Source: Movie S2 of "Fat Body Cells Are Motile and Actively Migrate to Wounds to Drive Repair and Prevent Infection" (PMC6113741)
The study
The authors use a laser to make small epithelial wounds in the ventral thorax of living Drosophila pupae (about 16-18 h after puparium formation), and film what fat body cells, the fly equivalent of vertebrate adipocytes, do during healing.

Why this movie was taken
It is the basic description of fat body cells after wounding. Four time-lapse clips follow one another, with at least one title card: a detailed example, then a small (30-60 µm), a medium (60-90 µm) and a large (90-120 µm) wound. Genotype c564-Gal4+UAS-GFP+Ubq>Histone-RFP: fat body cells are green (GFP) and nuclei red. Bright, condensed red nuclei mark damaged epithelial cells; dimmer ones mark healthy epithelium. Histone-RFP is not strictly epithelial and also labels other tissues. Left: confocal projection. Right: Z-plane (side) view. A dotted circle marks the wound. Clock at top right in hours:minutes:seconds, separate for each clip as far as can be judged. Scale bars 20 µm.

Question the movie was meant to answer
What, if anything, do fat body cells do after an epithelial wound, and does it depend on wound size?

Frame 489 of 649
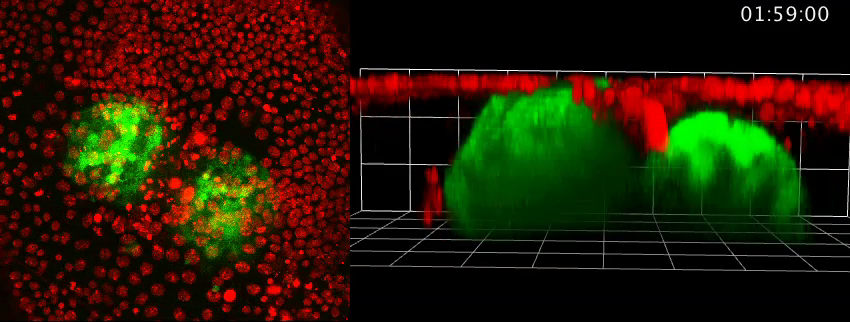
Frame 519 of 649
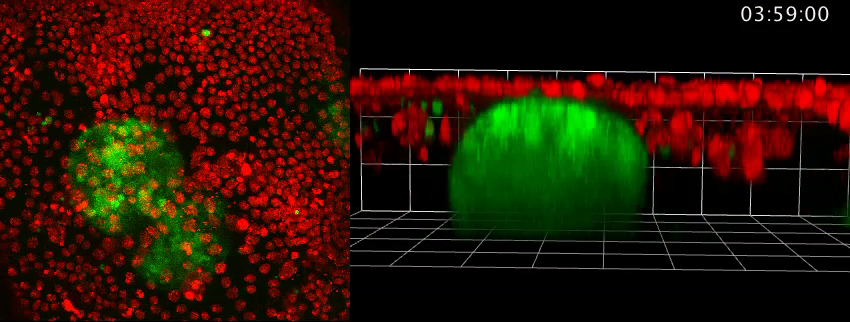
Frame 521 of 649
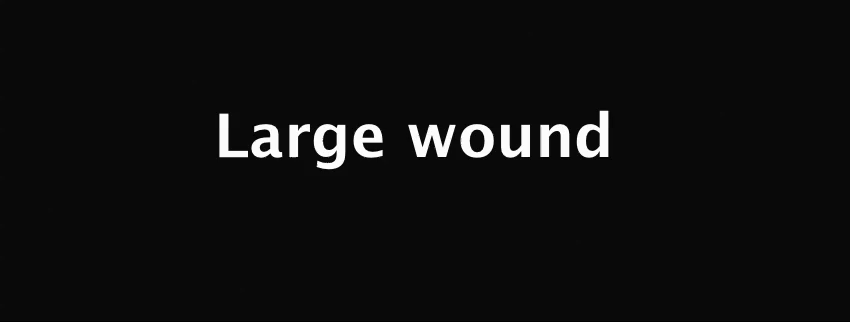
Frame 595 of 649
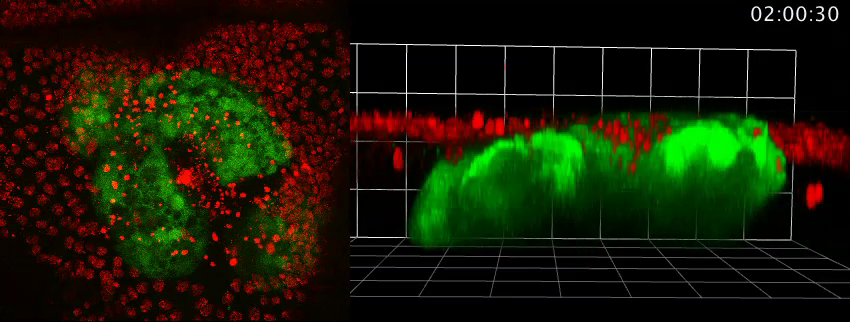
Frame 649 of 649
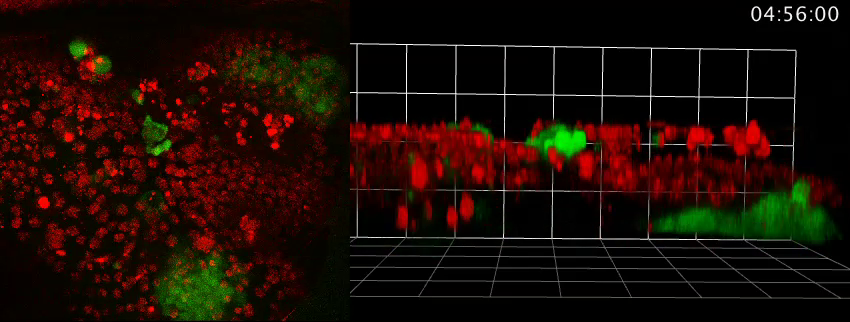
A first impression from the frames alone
A departing fat body cell appears to tear, leaving beaded pieces at its attachment site. At 2:52 the contact is broad and smooth. By 3:51 it has blunt lobes at the level of the nuclei above a broad body. At 4:56 the large bodies lie deeper and to the sides, while compact GFP pieces remain at the site. My notes from the intermediate frames describe necks and beading before separation. Departure may therefore be a rupture of firm attachments instead of clean detachment. A large nutrient-storing cell giving up cytoplasm at a wound could add lipid, membrane or antimicrobial material, though none of these is shown. Pinching by the closing epithelium, or local death of the cell edge, could give the same result.

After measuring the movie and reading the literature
Departing fat cells sometimes leave pieces at wounds
At two of six fly skin wounds filmed until their giant fat cells withdrew, parts of the cells spread at the wound stayed behind on thin stalks, broke off and rounded up into free pieces, while at the other four no clear piece was left.

The count comes first: clear pieces were left at 2 of 6 wounds followed until fat body cells withdrew. The cause of separation was not tested.

In the large-wound clip the contact is a broad sheet at 3:38. In half an hour it shrinks from about 1,700 to 315 µm2 and divides into blunt lobes. At 4:17-4:23 these are ovals on narrow stalks converging on the wound. In side view the bodies sink away while separate GFP objects stay in the nuclear layer. Four main pieces of 42-102 µm2 are present at 4:36. Their summed visible area then falls by about 59% in 20 minutes, so long survival is not shown. The upper pieces drift beside bright nuclei; only a scrap stays at the site.

The second case is mmc6 (Movie S5; Fascin in fat body cells, one-minute frames). Two lobes stay in the epithelial plane after the body has dropped below it, joined by a bright thread to the rim of the opening. The thread breaks, and two shrinking, rounding beads remain to the end. Here the tether breaks instead of being retracted, and the pieces are traced to lamellipodia, not to hemocytes.

Counter-examples matter. In mmc9 the cell takes back large blebs and withdraws with no green piece. mmc8 shows no stalked lobes, and the medium clip no traceable piece. Clip 1 leaves only micrometre specks of unknown origin. mmc5 is unresolved; the small clip and mmc11 end too early. Departure can therefore be clean.

'Departure may be rupture' is partly supported. Separation is seen; rupture of firm attachments is one of several causes. I lean to severing at the narrowing rim with pull from the body (about 45%), because stalks meet there. But the opening measurement is threshold-dependent, not monotonic and never reaches zero. Traction rupture (35%) and local death (12%) remain. Whether lobes lie outside the epithelium, and whether pieces deliver anything or are eaten, is untested.

The paper reports detachment, lamellipodia and blebs. Its five figures and supplement text show no report of residue. Detached neutrophil trails are the nearest known event, so this is a new case of a known kind, in two pupae. The decisive test is a fat-body-only membrane marker filmed through release at 30 seconds or less, with epithelial myosin or fat body lamellipodia reduced in separate arms.

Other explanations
(a) Traction rupture of firm attachments, about 35%. Drawn-out threads fit; stalks meeting at the rim fit severing there better, but the movies cannot separate the two.
(b) Local death of the cell edge, about 12%. Beaded shape and loss of piece area fit. Against: lobing starts in a continuous cell that then withdraws, and the paper shows blebs on plugging cells well before departure. The GFP level does not exclude it.
(c) c564-positive hemocytes mistaken for pieces, about 5% for the main pieces. Small round green cells exist (one of about 20 µm2 at 631-641), but the main pieces are traced to the sheet, are dumbbell or branched, and by eye contain no nucleus at 637-639. The red values of checks are biased because the mask excludes red pixels, so they are not used. Later contact with bright nuclei may be hemocyte uptake: untested.
(d) Unseen membrane link with later retraction, about 5%. Cytosolic GFP could miss a link; no retraction is seen, and in mmc6 the visible tether breaks.
(e) Frame or display artefact: rejected. The constant green object of about 110 px at the mmc6 hole centre is static and was excluded.
Percentages for a and b concern cause; c and d concern what the pieces are.

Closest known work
Nearest source: PMC6113741 (opened): wound plugging, lamellipodia, blebs and departure; residue not mentioned.
Nearest event: PMC7806483 (opened, keyword passages): adhesion elongates neutrophil uropods, which detach as trails. Same: a held part stretches and detaches. Differs: small leukocyte rear against giant wound-plugging fat cell.
PMC9536838 (opened, keyword passages): C. elegans germ cell lobes cannibalised by endoderm; no wound or departure.
PMC12148041 (opened, keyword passages): unwounded pupal fat body cells swim with only rare small blebs; no fragment passage returned.
PMC11473597, PMC9786993 (abstracts only): migrasomes on retraction fibres.
Left as new: stalked lobes and pieces of about 5-10 µm from fat body cells leaving a wound, in two pupae.

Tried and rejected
Four wounds with withdrawal and no clear piece. mmc9: blebs at 185-219 are reabsorbed; no green piece stays at the sheet to 254, though the cell still touches the hemocyte mass below it. mmc8: viewed every 1-8 frames over 236-286, the cell moves off without stalked lobes; a few small green dots among hemocytes cannot be assigned because both cell types are green. Medium clip, every kept frame 485-519: no piece traceable to a contact; small green cells drift by and the bodies remain nearby. Clip 1: micrometre specks at the site from about 2:35 to 3:51, not evident at 21-45; origin unresolved and not counted; the automatic speck count was swamped by cell texture.
Unresolved: mmc5, two red (Cherry-Fimbrin) patches remain at epithelial level at 1:47-2:05 but the body lies close below. Not testable: small clip (neck at 413-421, still attached), mmc11.
Withdrawn from my first version: 'long-lived' and 'not emptying'. Piece area falls in the large clip, and in mmc6 the beads shrink from 569 to 297 px and 441 to 271 px while rounding. Searches 23-25, 30, 31, 35, 36 found no report of fat body pieces; they match titles and abstracts only.

